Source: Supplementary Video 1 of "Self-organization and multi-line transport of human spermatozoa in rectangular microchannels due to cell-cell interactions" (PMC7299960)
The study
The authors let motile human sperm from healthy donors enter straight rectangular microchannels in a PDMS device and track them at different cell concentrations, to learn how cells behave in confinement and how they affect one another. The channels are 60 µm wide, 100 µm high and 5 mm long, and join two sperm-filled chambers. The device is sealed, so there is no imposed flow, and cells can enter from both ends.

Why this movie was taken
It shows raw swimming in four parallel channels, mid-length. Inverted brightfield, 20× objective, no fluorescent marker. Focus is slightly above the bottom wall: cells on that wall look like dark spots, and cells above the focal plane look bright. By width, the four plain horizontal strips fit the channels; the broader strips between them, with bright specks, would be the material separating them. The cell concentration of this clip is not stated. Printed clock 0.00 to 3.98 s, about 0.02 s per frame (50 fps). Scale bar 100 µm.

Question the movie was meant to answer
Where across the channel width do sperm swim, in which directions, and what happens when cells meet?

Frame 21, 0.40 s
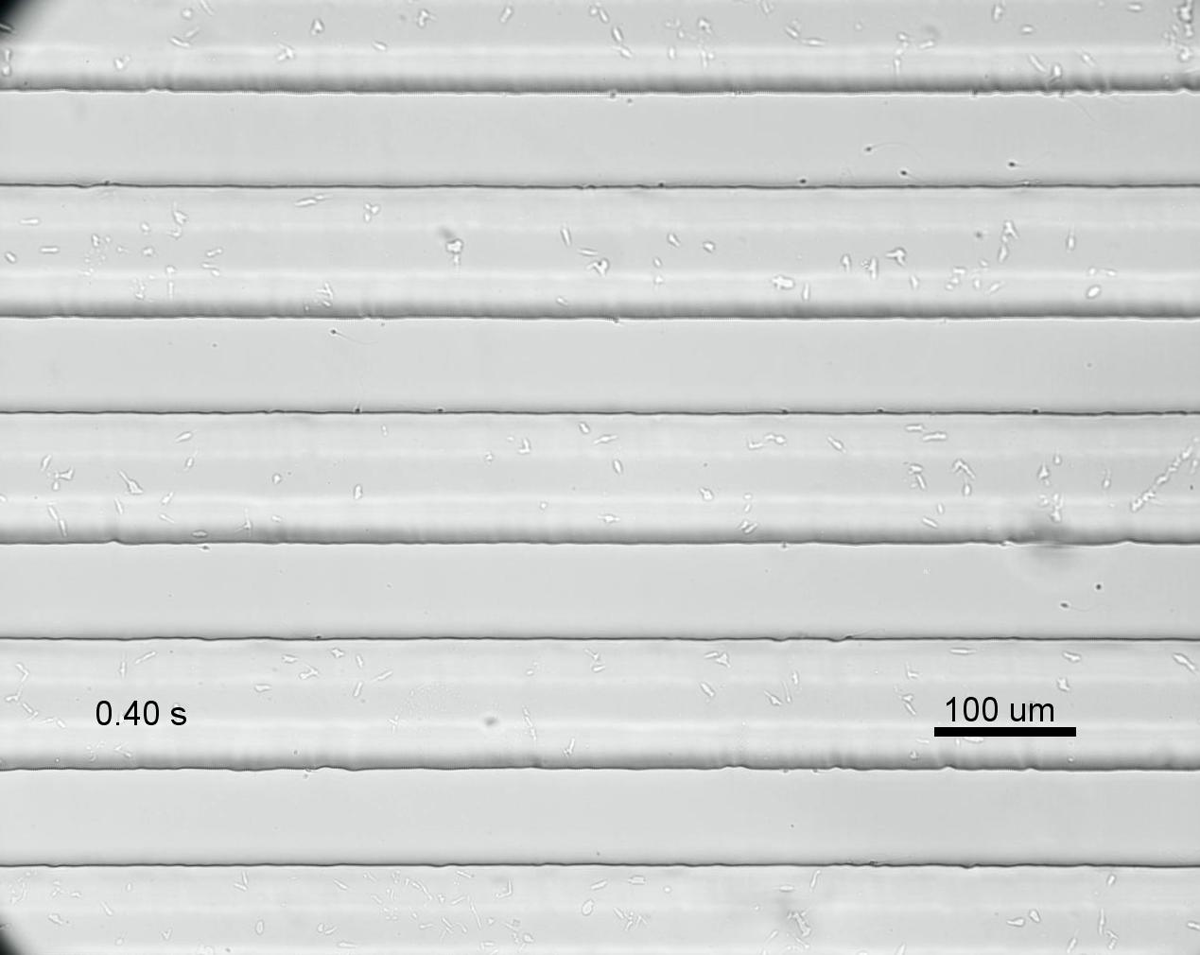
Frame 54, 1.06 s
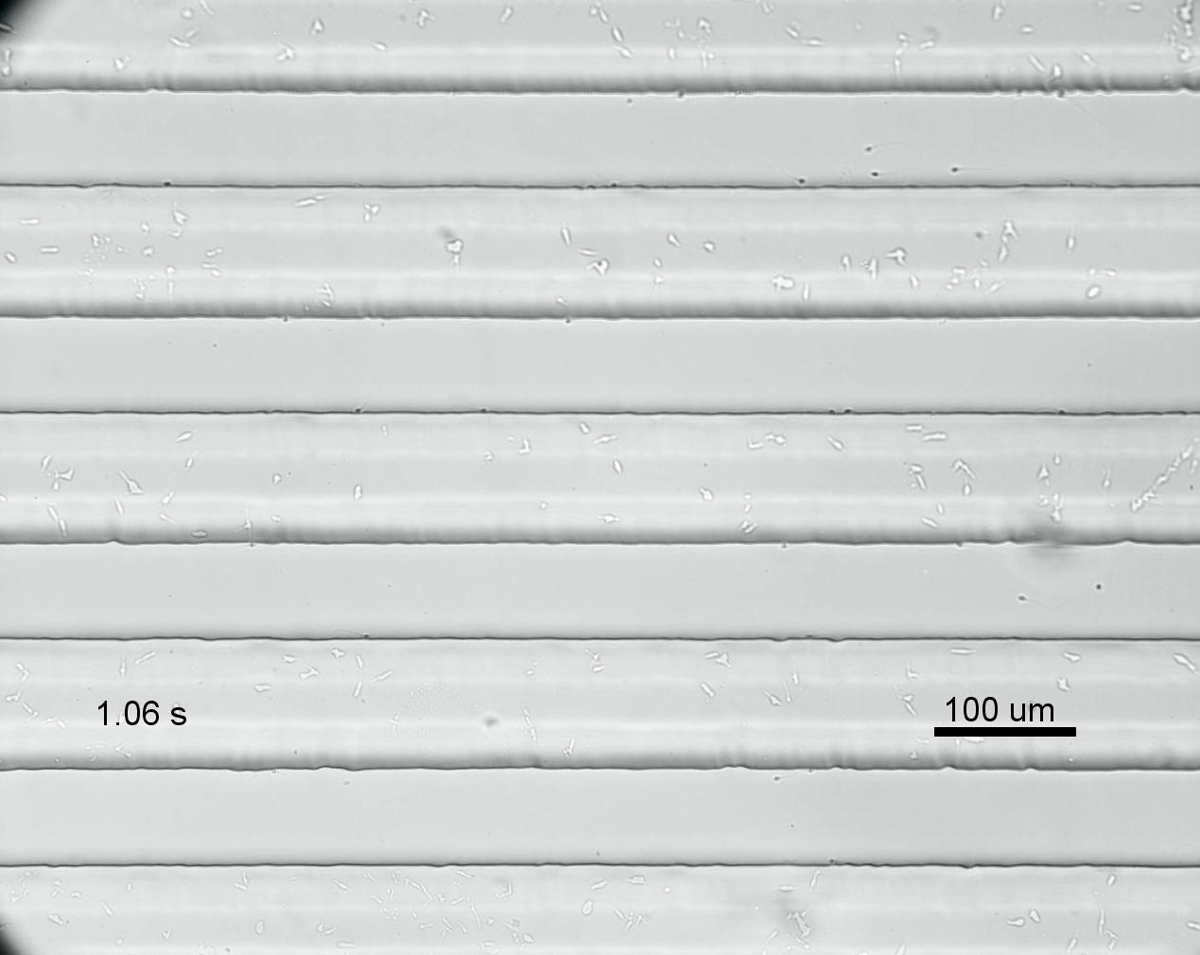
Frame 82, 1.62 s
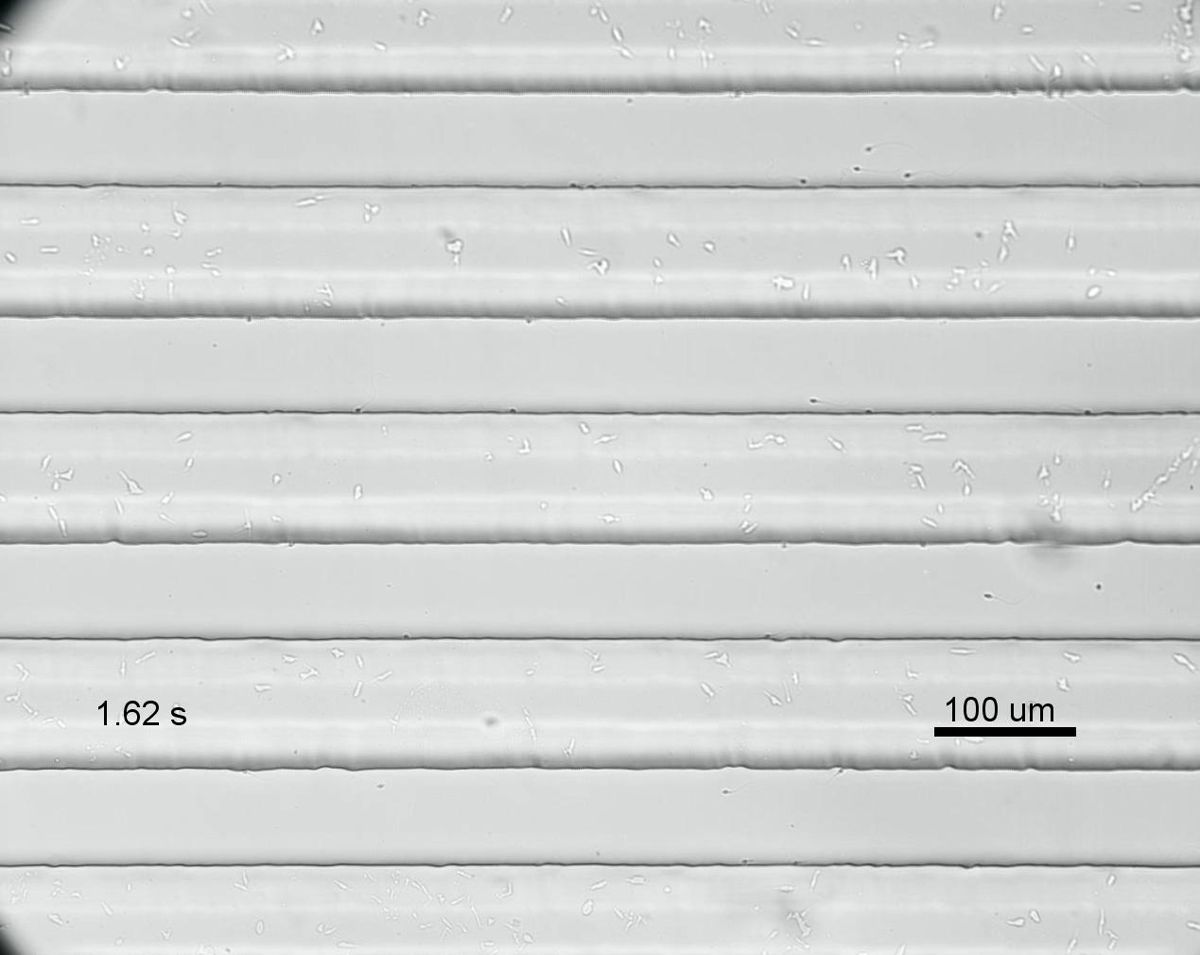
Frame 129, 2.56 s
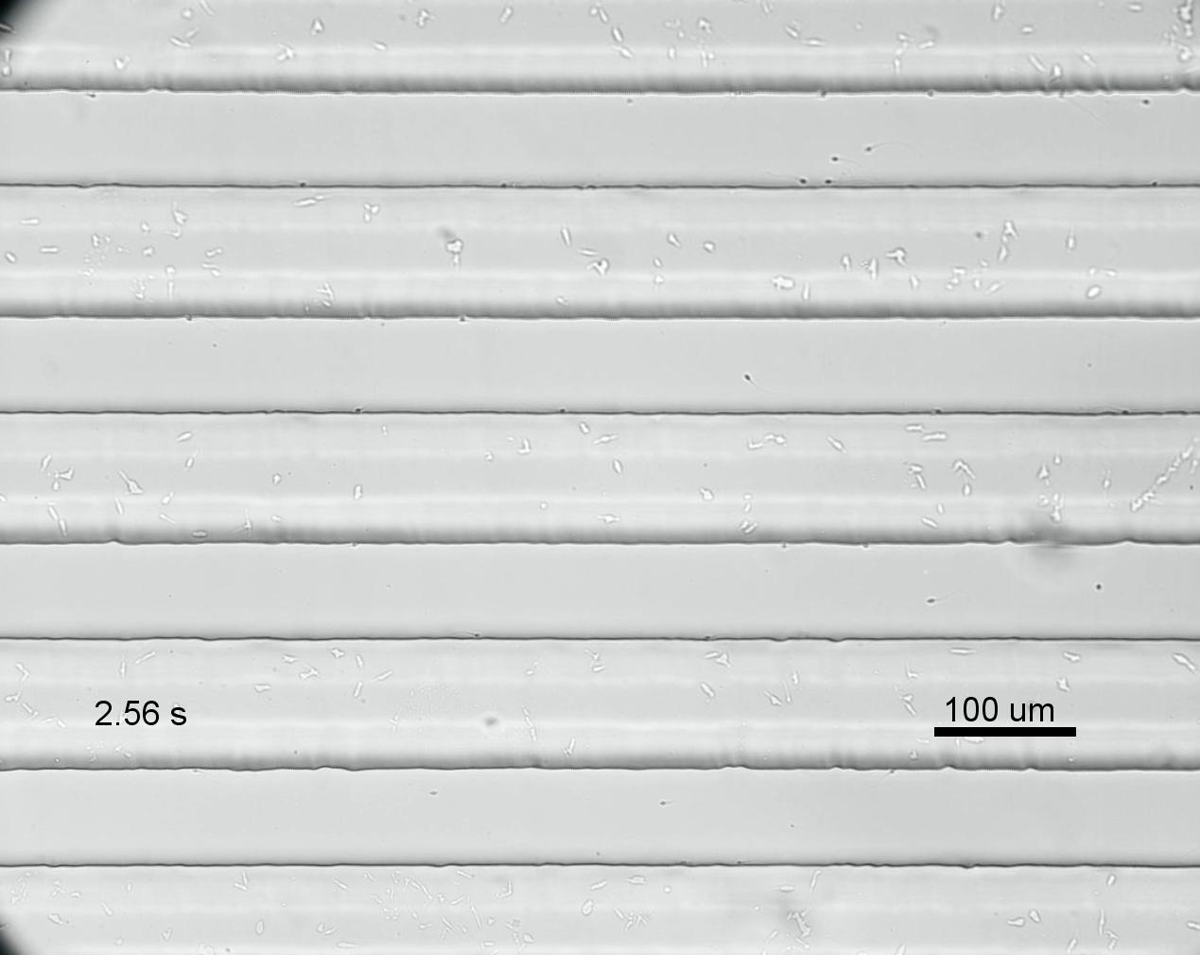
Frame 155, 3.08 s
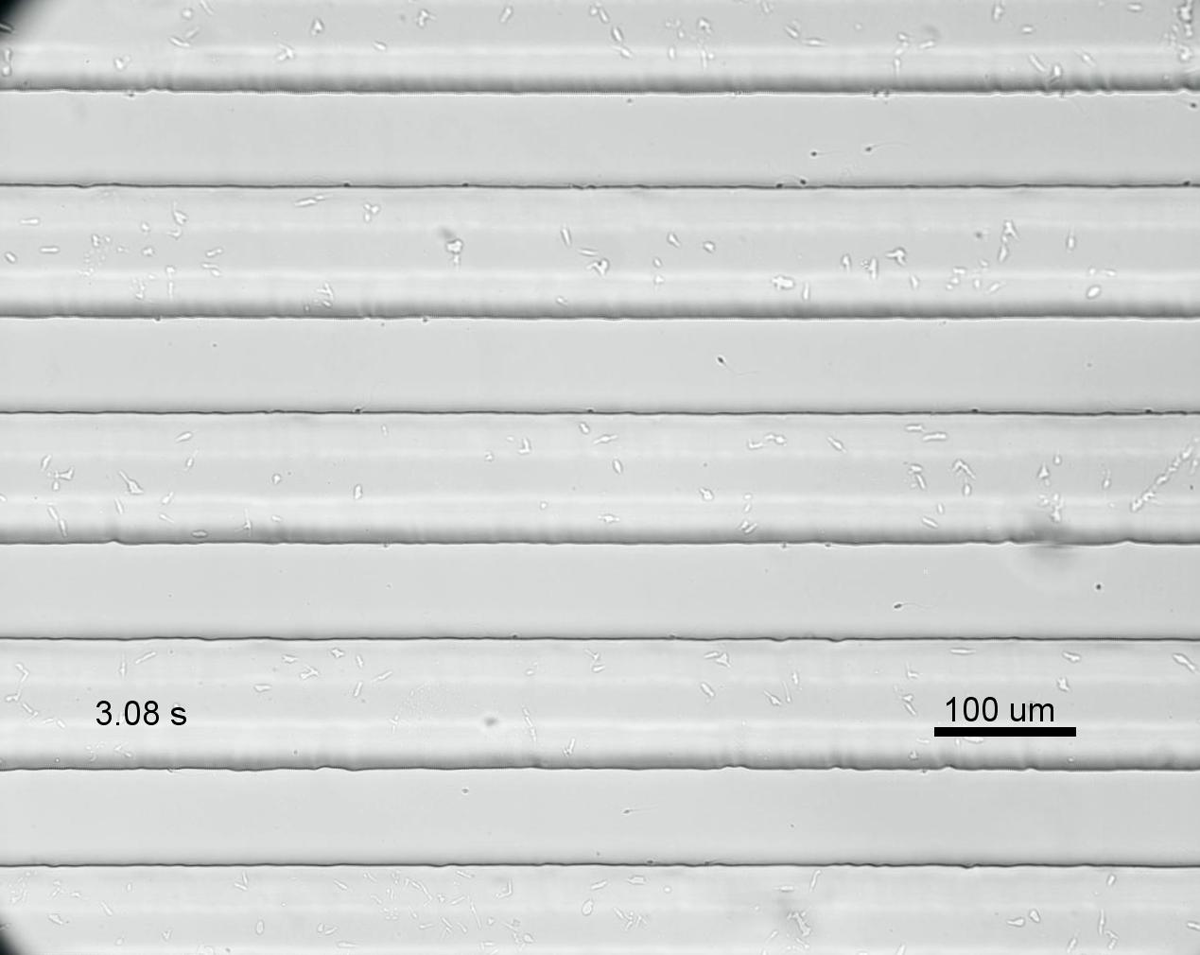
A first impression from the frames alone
Very shallow deflections are enough to escape the wall. Seen: between 1.62 and 2.56 s the two displaced fourth-channel cells gained roughly 5–8 µm across for about 38–45 µm along, a course near 10° to the wall, and the second-channel cell left at about 20°. None fell back. A first-channel cell that moved off by about 6 µm ran almost parallel instead. Inference: the wall's hold may be short-ranged and angular, with a small critical heading or a few micrometres of head offset separating recapture from escape. If the attraction were long-ranged, cells leaving at 10° should be pulled back.

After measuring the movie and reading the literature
No escape threshold shown for wall-leaving sperm
A few sperm displaced from a channel wall drifted off at shallow angles and did not return within four seconds, but in a companion movie two sperm moving off at similar or steeper angles came back, so these clips do not establish a small critical angle for escape.

Human sperm in these channels travel mainly along the corners. When two meet head-on, one often stays and the other is displaced. The first reader saw displaced cells leave at 10-20° without returning, and inferred a short-ranged hold with a small critical heading or offset.

The test that would decide this, return against angle and offset after many collisions, cannot be run here: the clips last 4 s, collisions are few, and most tracks are cut short.

What is seen: five cells leave the wall in this clip and none of the five is back by the end. Three pass 25 µm. One channel 4 cell runs parallel at about 16 µm for a second, and a channel 1 cell leaves view while still moving off at about 3°; those two are undecided. The '10°' in the report is a later course: the other channel 4 cell was released at 16-22°, and the channel 2 cell steepened from 9-17° to about 50°. Zero of five allows a return rate up to 45%.

What goes against a threshold: in MOESM3 two returns checked by eye began at 14-18° and 17-30°, though neither was seen to follow a collision. Over three movies, return from 7-12 µm off the wall was 6/42, 7/34 and 4/22 from shallow, middle and steeper headings, with no detectable difference; the numbers are small and entries not fully independent. A channel 3 cell heading out at 8° turned back at 30 µm, but it was not seen leaving the wall.

What supports the reader: no named cell returned, one cell goes straight at about 12°, and at 3-12° cells near the wall turned inward no more often, statistically, than in mid-channel (17/42 v 9/34, p = 0.23). At 12-22° they did (11/34 v 1/35, p = 0.001, exploratory).

I first favoured each cell's own path curvature as the cause. A check of whether curvature persists along a path gave 13/18 agreement in sign in the sparser movies but 59/115 in the dense one, and nothing pooled. Curvature is therefore an untested suggestion, as is any range of attraction.

The source paper shows such a collision (Fig 3d), draws turning modes (Fig 1), and describes a corner well and less stable left-turning cells. It gives no release angle or return rate. PMC4448824 models height-dependent wall attraction. What is left is a tally too small to settle the question, and a clear measurement for longer recordings.

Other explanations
1. Small critical heading or head offset (first reader), 0.15. For: 5 of 5 leavers in this clip did not return, and cell 23 runs nearly straight at about 12° from 12 to 39 µm; the shallow bin near the wall shows no significant excess turning over mid-channel. Against: two checked returns at 14-30° in MOESM3; no detectable dependence of return on angle; cell 22 runs parallel at 16 µm. Not excluded for collision-displaced cells specifically.

2. Longer-ranged hydrodynamic attraction acting slowly, 0.1. For: the model in PMC4448824 has attraction strongest near 0.35 cell lengths at one setting (about 20 µm for a 60 µm cell by my conversion, high viscosity); one MOESM3 cell seen 23 µm off came back to 8 µm. Against: cells 16 and 23 were not pulled back; the opposite wall acts too.

3. Wall bumps set the release: both channel 4 meetings lie near notches, but the channel 2 meeting does not. About 0.05.

4. Movement off the floor, unseen in projection: untestable, about 0.05.

Tracking artefact or imposed flow is unlikely: cells are clear by eye, move both ways, and controls stay flat.

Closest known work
Nearest: PMC7299960 (source, opened). Same collisions and displacement from corners; it does not measure what happens after displacement as a function of angle.
PMC4448824 (opened, passages): elastohydrodynamic model of sperm near walls and backsteps; attraction rises then falls with height, and cells can pitch away at other settings. Single model cells, no collisions.
PMC4876399 (tried to open; only title and abstract came back): bull sperm predominate in corners.
PMC3361448 and PMC3557090 (not in the open collection; not read): known to me only as cited in PMC4448824, for scattering at corners and close contact; may hold related data.
Left as new: only a small, underpowered tally of return against outward heading.

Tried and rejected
Return against heading at first 7 µm crossing: MOESM3 returns at -8, 11, 18, 30° and escapes at 4, 18, 32°; no threshold, but 12 of 19 cut short. Intrinsic curvature as the cause: persistence test came out weak or null (13/18, 59/115, pooled 72/133), so my first reading was narrowed. Near-wall turning at 3-12°: not different from mid-channel (p = 0.23). Critical offset: not separable from heading with these numbers. The last per-cell script in a check stopped with an error; figures used come from a check. Eight literature searches found no measurement of return after collision; two key earlier papers could not be read.

